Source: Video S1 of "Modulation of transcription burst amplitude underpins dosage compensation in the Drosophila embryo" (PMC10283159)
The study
The authors film transcription of four X-linked genes in living male and female Drosophila embryos during nuclear cycle 14 (nc14) and use modelling to compare transcriptional bursting between the sexes.

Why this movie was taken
It is the representative male embryo for the gene sog. One X-linked sog copy carries 24 MS2 loops in its first intron. Maternally supplied MCP-GFP (green) binds the loops in new RNA, so a bright green spot in a nucleus marks active sog transcription, and its brightness reflects the number of transcribing polymerases. His-RFP (magenta) labels nuclei. Single panel, lateral view, maximum intensity projection, 40x objective, about 20 s per frame; the printed clock runs from 0 to about 50 min. Scale bar 30 µm.

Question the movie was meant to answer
When and where do nuclei transcribe sog during nc14, and how does the signal in each nucleus change over time?

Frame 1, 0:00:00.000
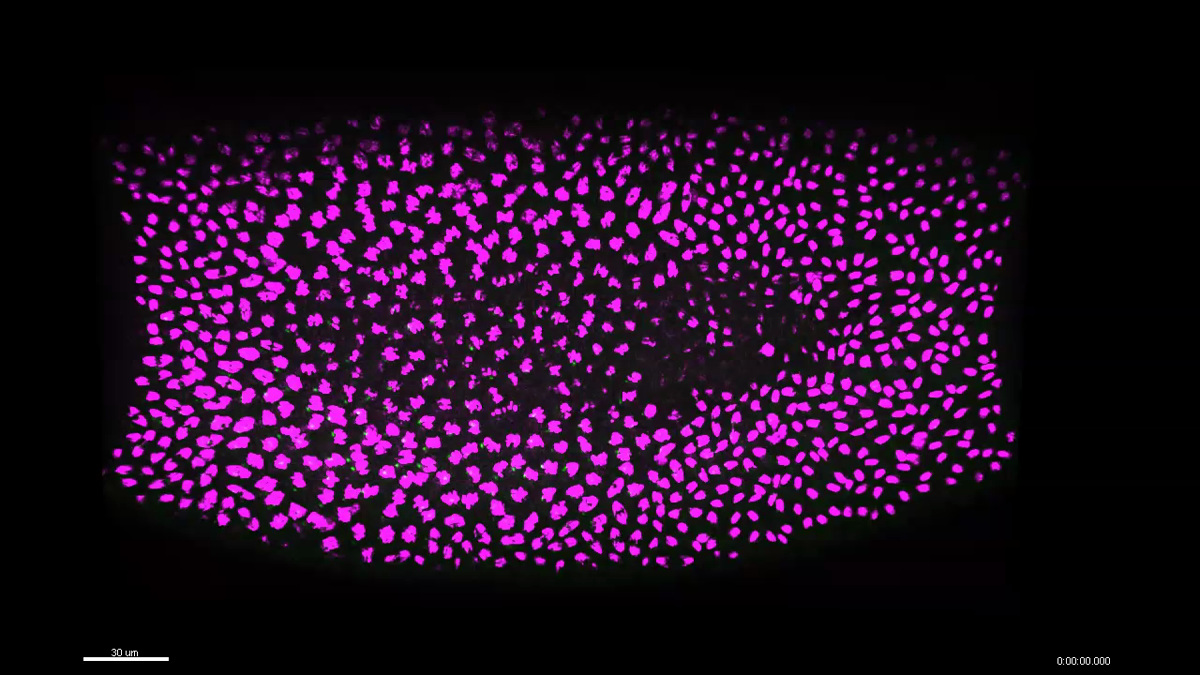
This is a Drosophila embryo at the syncytial blastoderm stage, when thousands of nuclei share one cytoplasm just beneath the surface and divide in near-synchrony until cellularization in nc14. In other work, sog is switched on in broad lateral bands by moderate to low nuclear Dorsal, helped by Zelda, and is kept off in the ventral mesoderm by Snail; its protein antagonizes Dpp (BMP) signalling. If the embryo is male, as the label implies, its one X-linked sog copy must match the output of a female's two. MCP-GFP spots will report how many polymerases carry MS2 RNA on the tagged copy, nucleus by nucleus.

The embryo is in the mitosis that leads into nc14. Its chromosomes are compacted, and a division wave is crossing the field: nuclei in the middle still hold ragged, lobed prometaphase- or metaphase-like chromatin, some nearby figures are splitting, and toward one end small, closely spaced daughter chromatin masses show that segregation is already done. The opposite end also looks more advanced than the middle. Roughly 60 clear MCP-GFP spots remain on or beside the condensed chromatin, almost all in the lagging middle region and on one side of it, presumably ventrolateral; the end that has already divided has essentially none. They are probably nc13 sog transcripts not yet released as mitosis shuts transcription down, rather than new nc14 synthesis.

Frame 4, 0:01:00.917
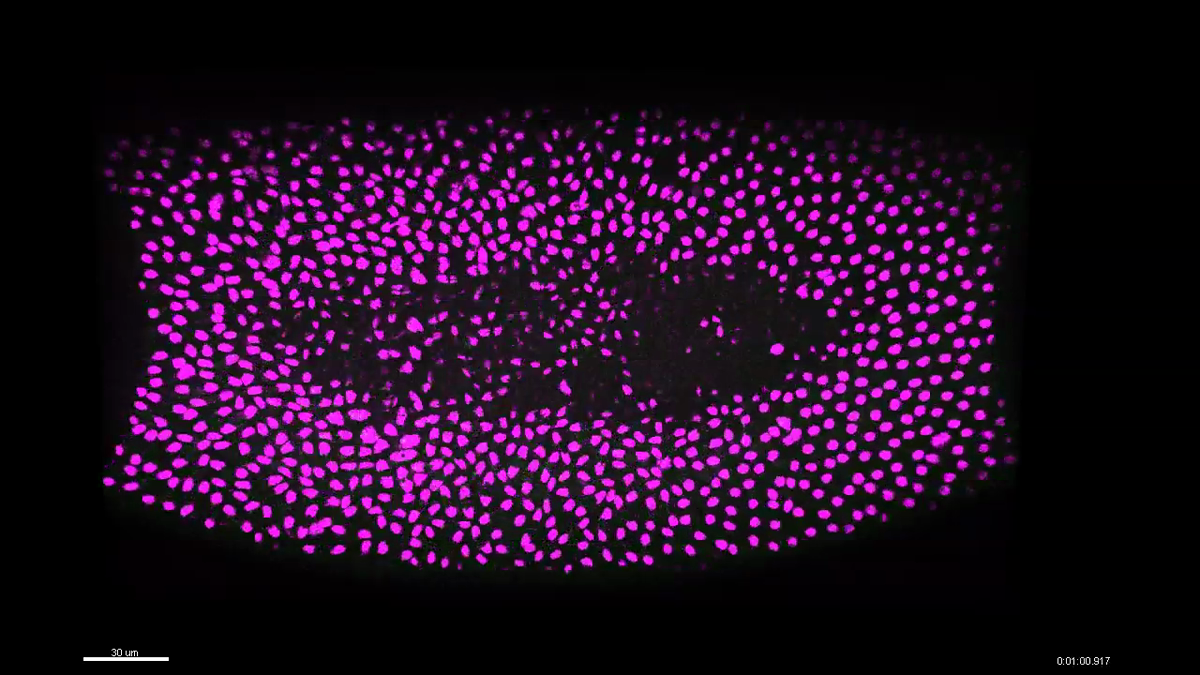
The embryo completes its last syncytial division over this minute. Anaphase sweeps inward from both ends: the lobed metaphase-like figures split into closely paired daughter masses, the lagging middle region going last, so nearly every visible figure has now separated. Such waves are known to reflect Cdk1 and APC/C activity spreading through the shared cytoplasm, which releases sister chromatids within seconds of their neighbours. At the end that divided first, daughter chromatin is already rounder and more evenly spaced, consistent with telophase and the start of nuclear re-formation.

The division also moves the nuclear layer: nuclei at both ends are carried away from the middle, by about 4–6 µm this minute and faster as it goes on. The dividing region probably pushes them, as its elongating spindles take up more room.

The remaining MCP-GFP spots fade over the same interval and are essentially gone. This supports reading them as leftover nc13 transcripts, with nascent RNA probably being released or aborted without new initiation. The most advanced daughters show no spots either, so sog has not visibly restarted.

The widening sparse patch at mid-flank probably holds nuclei outside the imaged depth, so absence of spots there is uninformative.

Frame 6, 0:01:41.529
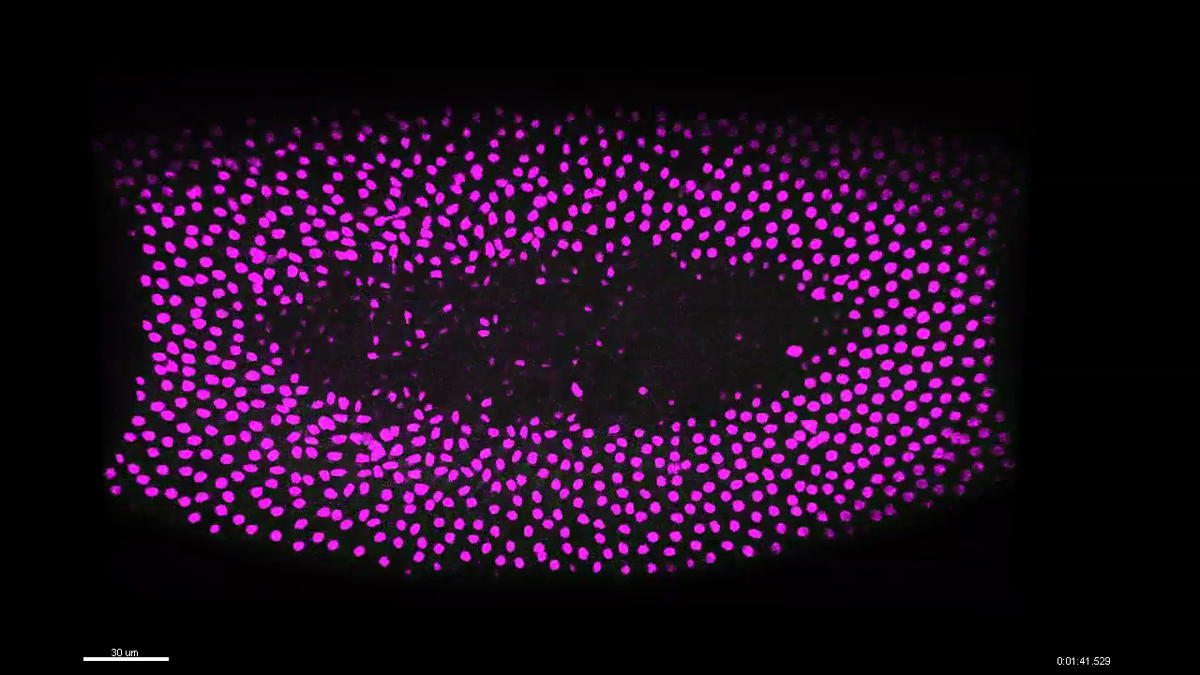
The embryo is finishing mitosis and entering nc14. Over about 40 s the elongated, closely paired daughter masses outside the mid-flank gap round up and spread into a more regular array, the last-dividing middle region catching up with the ends. In other work, elongating spindles and then overlapping microtubule asters push neighbouring nuclei apart, while falling Cdk1 activity lets the envelope re-form. The push is visible here: nuclei near both ends keep moving away from the middle, now at about 3 µm every 20 s, roughly 6 µm in all. His-RFP stays bright and compact, so chromatin has barely begun to decondense. A few daughters remain clumped or joined by a streak, including one near the gap, probably late separation or chromatin bridges, although overlap in the projection could look similar.

No convincing MCP-GFP spots have appeared, even in the earliest-dividing nuclei. That fits a delay while nuclei re-import factors such as Dorsal and Zelda, reload polymerase, and transcribe as far as the intronic MS2 loops. The gap keeps widening. Lateral spreading contributes a little, but most of it is probably nuclei moving out of the imaged depth, perhaps toward the surface, rather than being lost.

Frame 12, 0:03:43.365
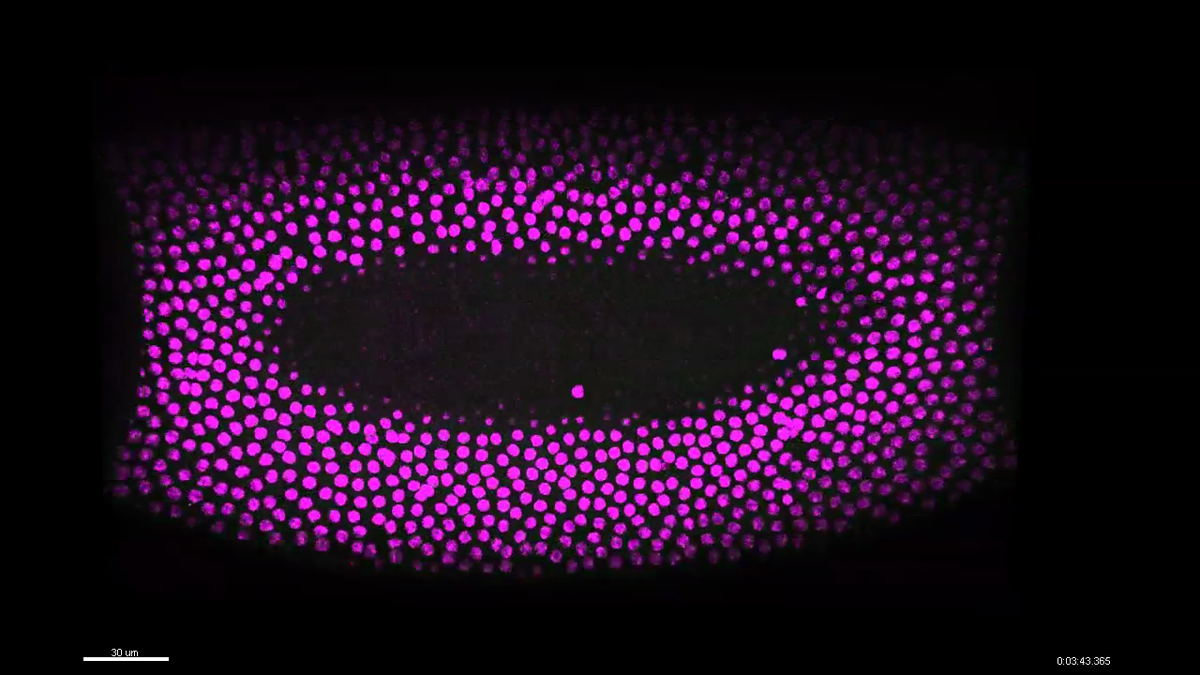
The embryo has left mitosis, its nuclei are re-forming for nc14 interphase, and the nuclear layer springs back. For the first 40 s or so nuclei near both ends still drift away from the middle; from about 2:20 they reverse and travel back toward it at about 2–3 µm every 20 s, recovering several micrometres by the end. Back-and-forth nuclear movement is known to follow mitotic waves, probably because spindle-driven pushing ends and the cortical actin and microtubule network recoils. Meanwhile the elongated daughters in the lagging middle region become round, and nuclei swell and settle into a tighter, more even array. Toward the ends, His-RFP has become dimmer and mottled, consistent with chromatin decondensing earliest where division finished first, although the curved edges also lie deeper. Nuclear import probably drives the swelling.

No persistent MCP-GFP spots have appeared, so sog remains silent at this sensitivity even in the earliest-dividing nuclei.

The mid-flank is now almost empty with a smooth margin, supporting nuclei settling in a layer shallower than the imaged depth. A lone bright nucleus still visible there would therefore lie below its neighbours. It, and perhaps a few persistently touching nuclei elsewhere, may be products of faulty division; defective nuclei are known to sink into the yolk. A yolk nucleus is another possibility for the lone one.

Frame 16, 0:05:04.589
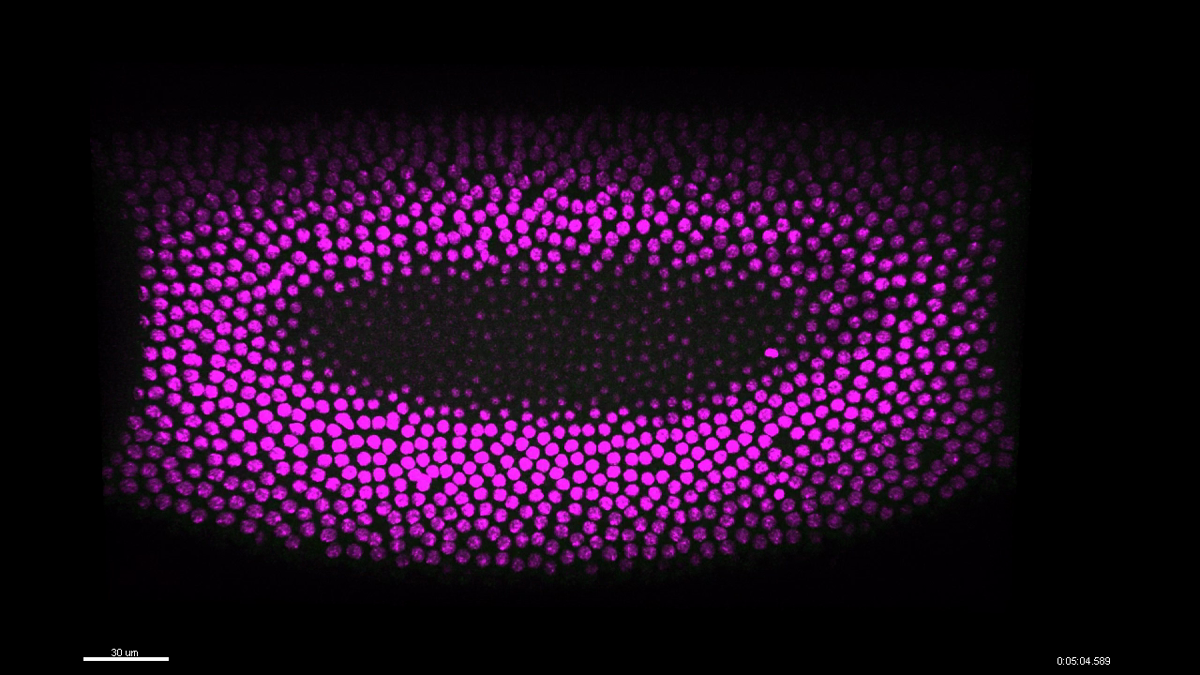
The nuclei are growing and unpacking their chromatin as nc14 interphase begins, while the layer finishes its recoil: nuclei from both ends move a further 3–4 µm toward the middle and then almost stop. They swell steadily, and the mottled His-RFP texture has spread from the ends and curved edges toward the mid-flank, leaving the latest, most uniform nuclei mainly in one band alongside the gap, where saturation may hide some texture. Import of histones and other nuclear proteins probably drives the swelling, while the patchiness reflects opening chromatin around regions that stay compact.

Within the gap, a regular lattice of small, dim His-RFP patches has emerged. These are probably the inner ends of nuclei growing down into the imaged depth, which confirms that the mid-flank was never empty, although a small focus or embryo shift could add to it. The lone bright nucleus shrinks and disappears, so it has probably left the imaged depth; sinking into the yolk is possible, but its direction cannot be read in projection. The compact one near the gap's end persists and moves with its neighbours, so it probably lies in the same cortical layer.

MCP-GFP shows only isolated, single-frame specks, so sog transcription has not visibly restarted, even where chromatin is most open.

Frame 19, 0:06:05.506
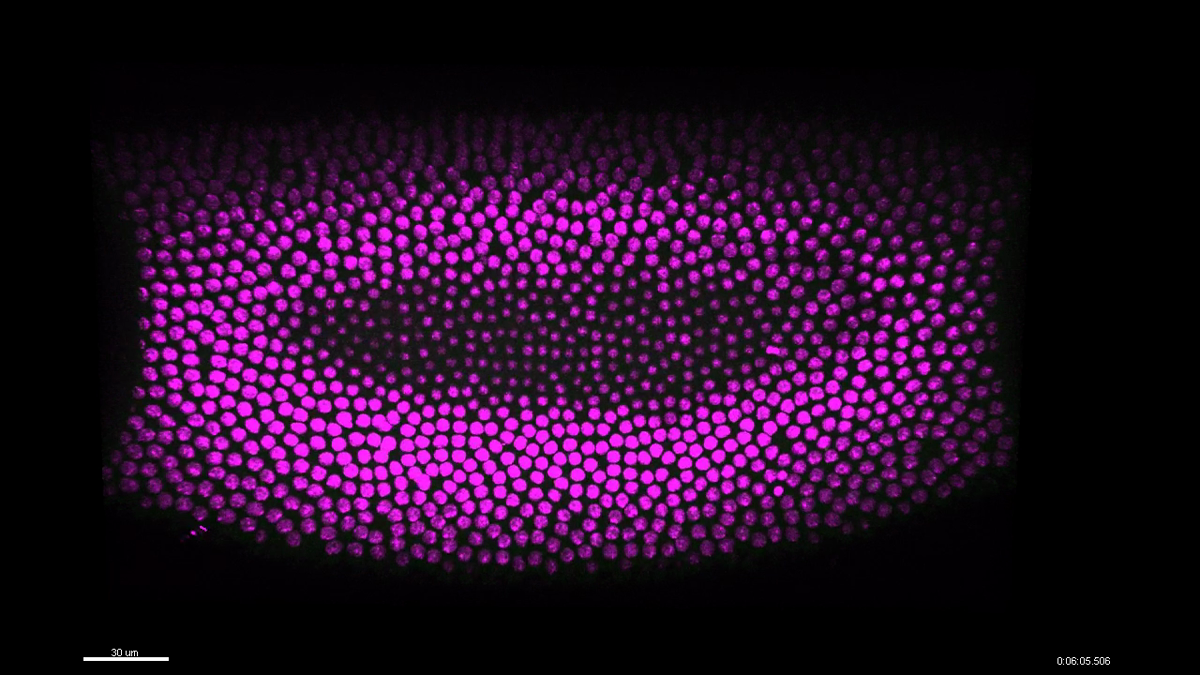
The nuclei keep enlarging, and over this minute those at the mid-flank extend well into the imaged depth. The faint patches in the gap sharpen into larger, mottled His-RFP discs. They fill in from the margin inward, fastest after the first 20 s, and leave only one end of the gap dim. Because each patch brightens where it is and becomes a wider disc, these are probably the rounded inner ends of nuclei pushing deeper beneath the most outward-bulging surface. Import-driven swelling and perhaps early microtubule-dependent elongation, known in nc14, could both contribute. A slight embryo or focus shift remains possible, though the surrounding nuclei now barely move.

Their mottling suggests that mid-flank chromatin is also decondensing, whereas the bright band beside the gap still looks uniform, partly through saturation. The compact body near the gap's end persists without reorganising like its neighbours, consistent with a defective nucleus.

sog is still essentially silent. Only in the last frame do one or two very faint MCP-GFP specks appear, in nuclei near the end that divided first; they are too weak to call on their own. Open-looking chromatin has thus gone several minutes without giving a clear signal.

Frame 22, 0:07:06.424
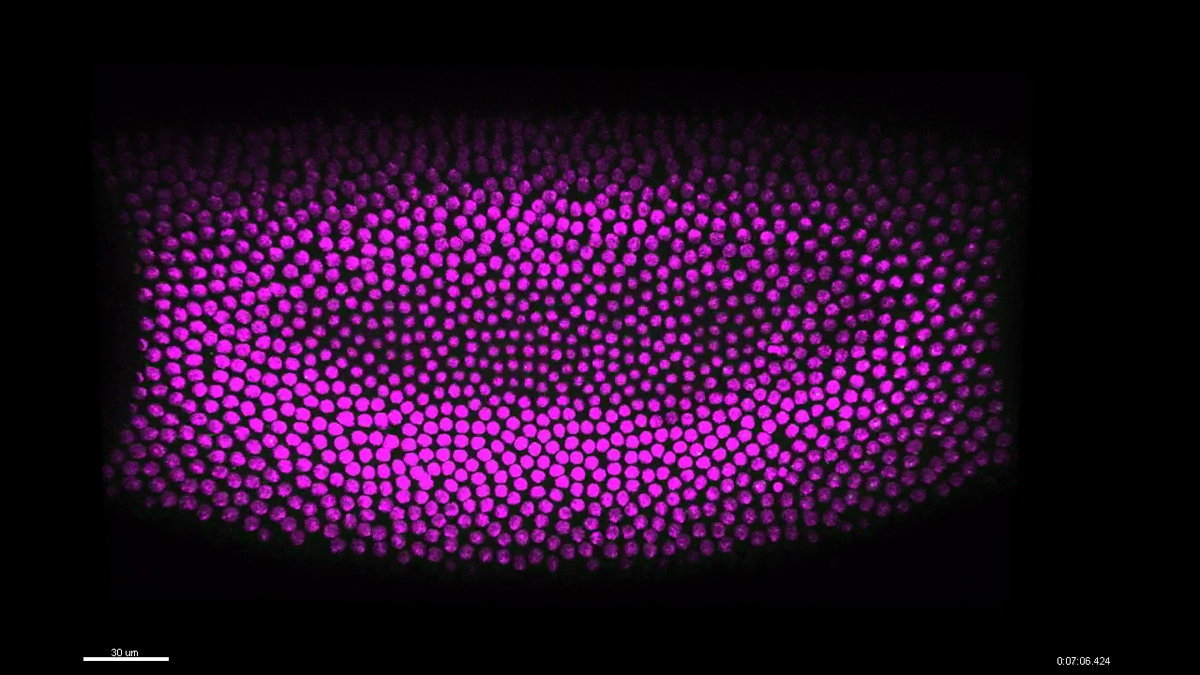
The embryo begins to transcribe sog again. Faint MCP-GFP spots appear in a few nuclei near the end that divided first, from about 6:25, and many stay in the same nuclei and brighten over the next 40 s; by the end a handful are clear, with the first few faint ones toward the other end. They all lie on one side, presumably ventrolateral. Starting where division finished first suggests that each nucleus runs a clock from its own mitosis: it must re-import Dorsal and Zelda, reload polymerase and transcribe as far as the intronic loops, which here takes at least six minutes. Their weakness means few polymerases carry completed MS2 loops so far.

The nuclei of the most outward-bulging flank keep extending into the imaged depth, so the nuclear layer now looks almost continuous. Their His-RFP discs widen and brighten in place, with the clearest step about 20 to 40 s into the interval. Continued swelling probably drives this, with early elongation or a small inward shift of the whole layer also possible. Spots could still be missed in these partly imaged nuclei. The compact body near the gap's end remains distinct as a bright bar against a rounder nucleus, so it has still not decondensed.

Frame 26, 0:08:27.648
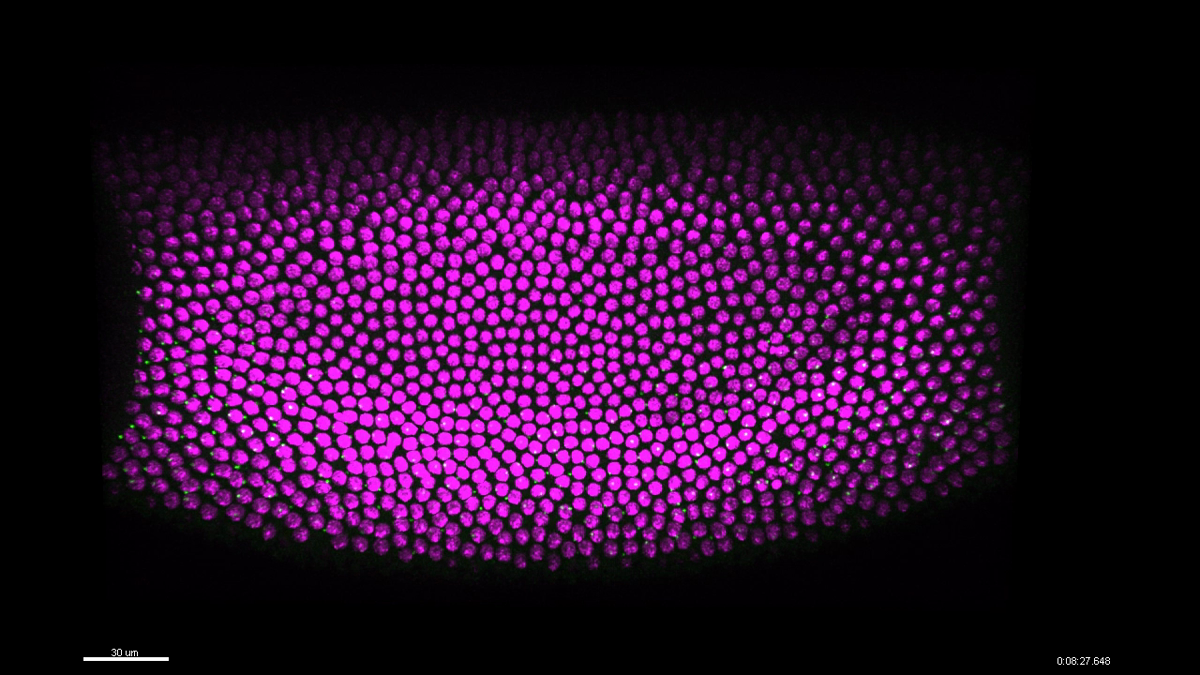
The embryo switches sog on across a broad band. The few weak MCP-GFP spots already present near the first-divided end are joined by others from the start of the interval; dozens are visible by about 7:45 and over 200 by the end, many persisting in the same nuclei and brightening, as expected if polymerases are accumulating on the gene rather than flickering noise. The sharpest jump, near 8:05, is partly an image-compression step, so the rise was probably smoother. Individual nuclei usually show at most one spot, fitting a single tagged copy, though this alone cannot establish sex.

Activation is regional: spots fill a broad band on one side, reaching higher at the ends, while nuclei on the opposite flank remain mostly silent. That side is probably ventrolateral, where Dorsal and Zelda activate sog; no clear Snail-repressed border is visible. The end that divided first leads, the other follows within about a minute, and the last-dividing middle lags, which fits a delay counted from each nucleus's own mitosis. Spots also appear in the bright, uniform-looking band, so its His-RFP appearance does not predict silence.

Mid-flank nuclei now look nearly full-sized, making their missing spots more informative.

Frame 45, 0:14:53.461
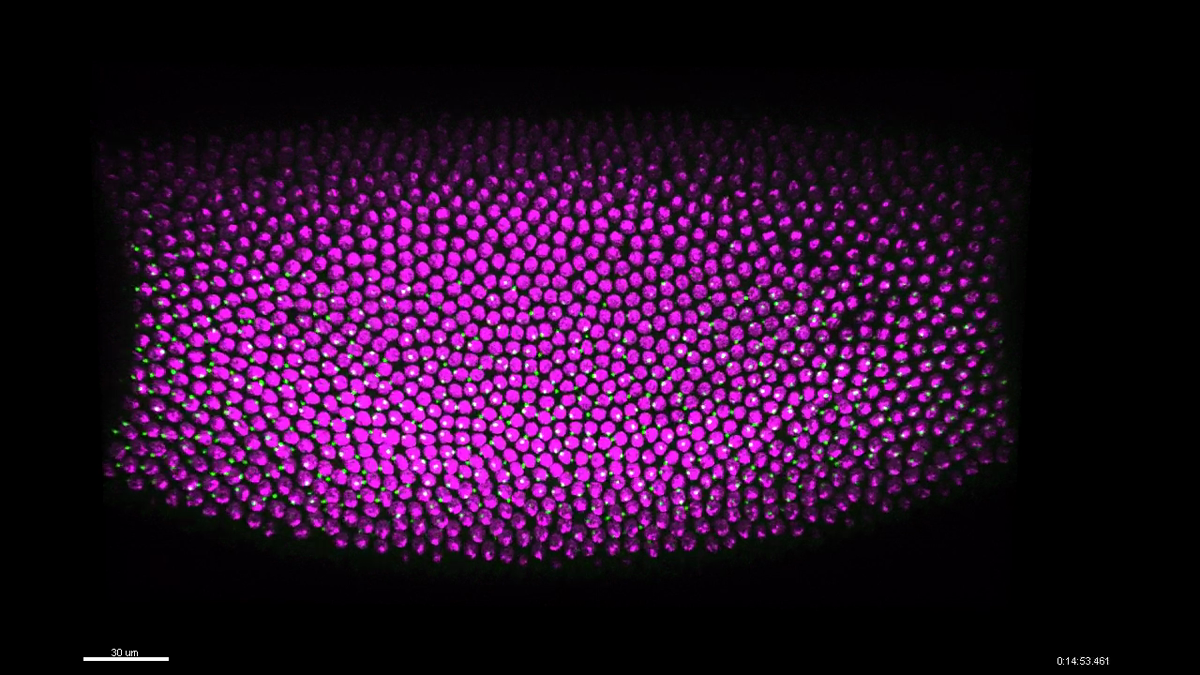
Sog transcription has become widespread across the presumed ventrolateral domain, and its border has moved dorsally. At first the active nuclei lie mainly in the ventral half. Over about four minutes, mid-flank nuclei switch on progressively farther dorsally, catching up with the ends; after that the border advances little and sparsely. The mid-flank divided only about a minute later, so its lag probably also reflects weaker or slower-accumulating Dorsal input, although imaging depth there may have hidden some early spots.

Within the domain most nuclei now carry one persistent MCP-GFP spot, usually brighter than before. This fits polymerases loading repeatedly and filling the long gene until initiation and completion approach balance. Dorsal nuclei remain silent. The most ventral rows look sparser, but curvature prevents calling this Snail repression.

His-RFP increasingly concentrates into one bright focus in many nuclei, clearest dorsally and at the edges. These foci are probably pericentromeric heterochromatin gathering into chromocentres, known to mature in nc14.

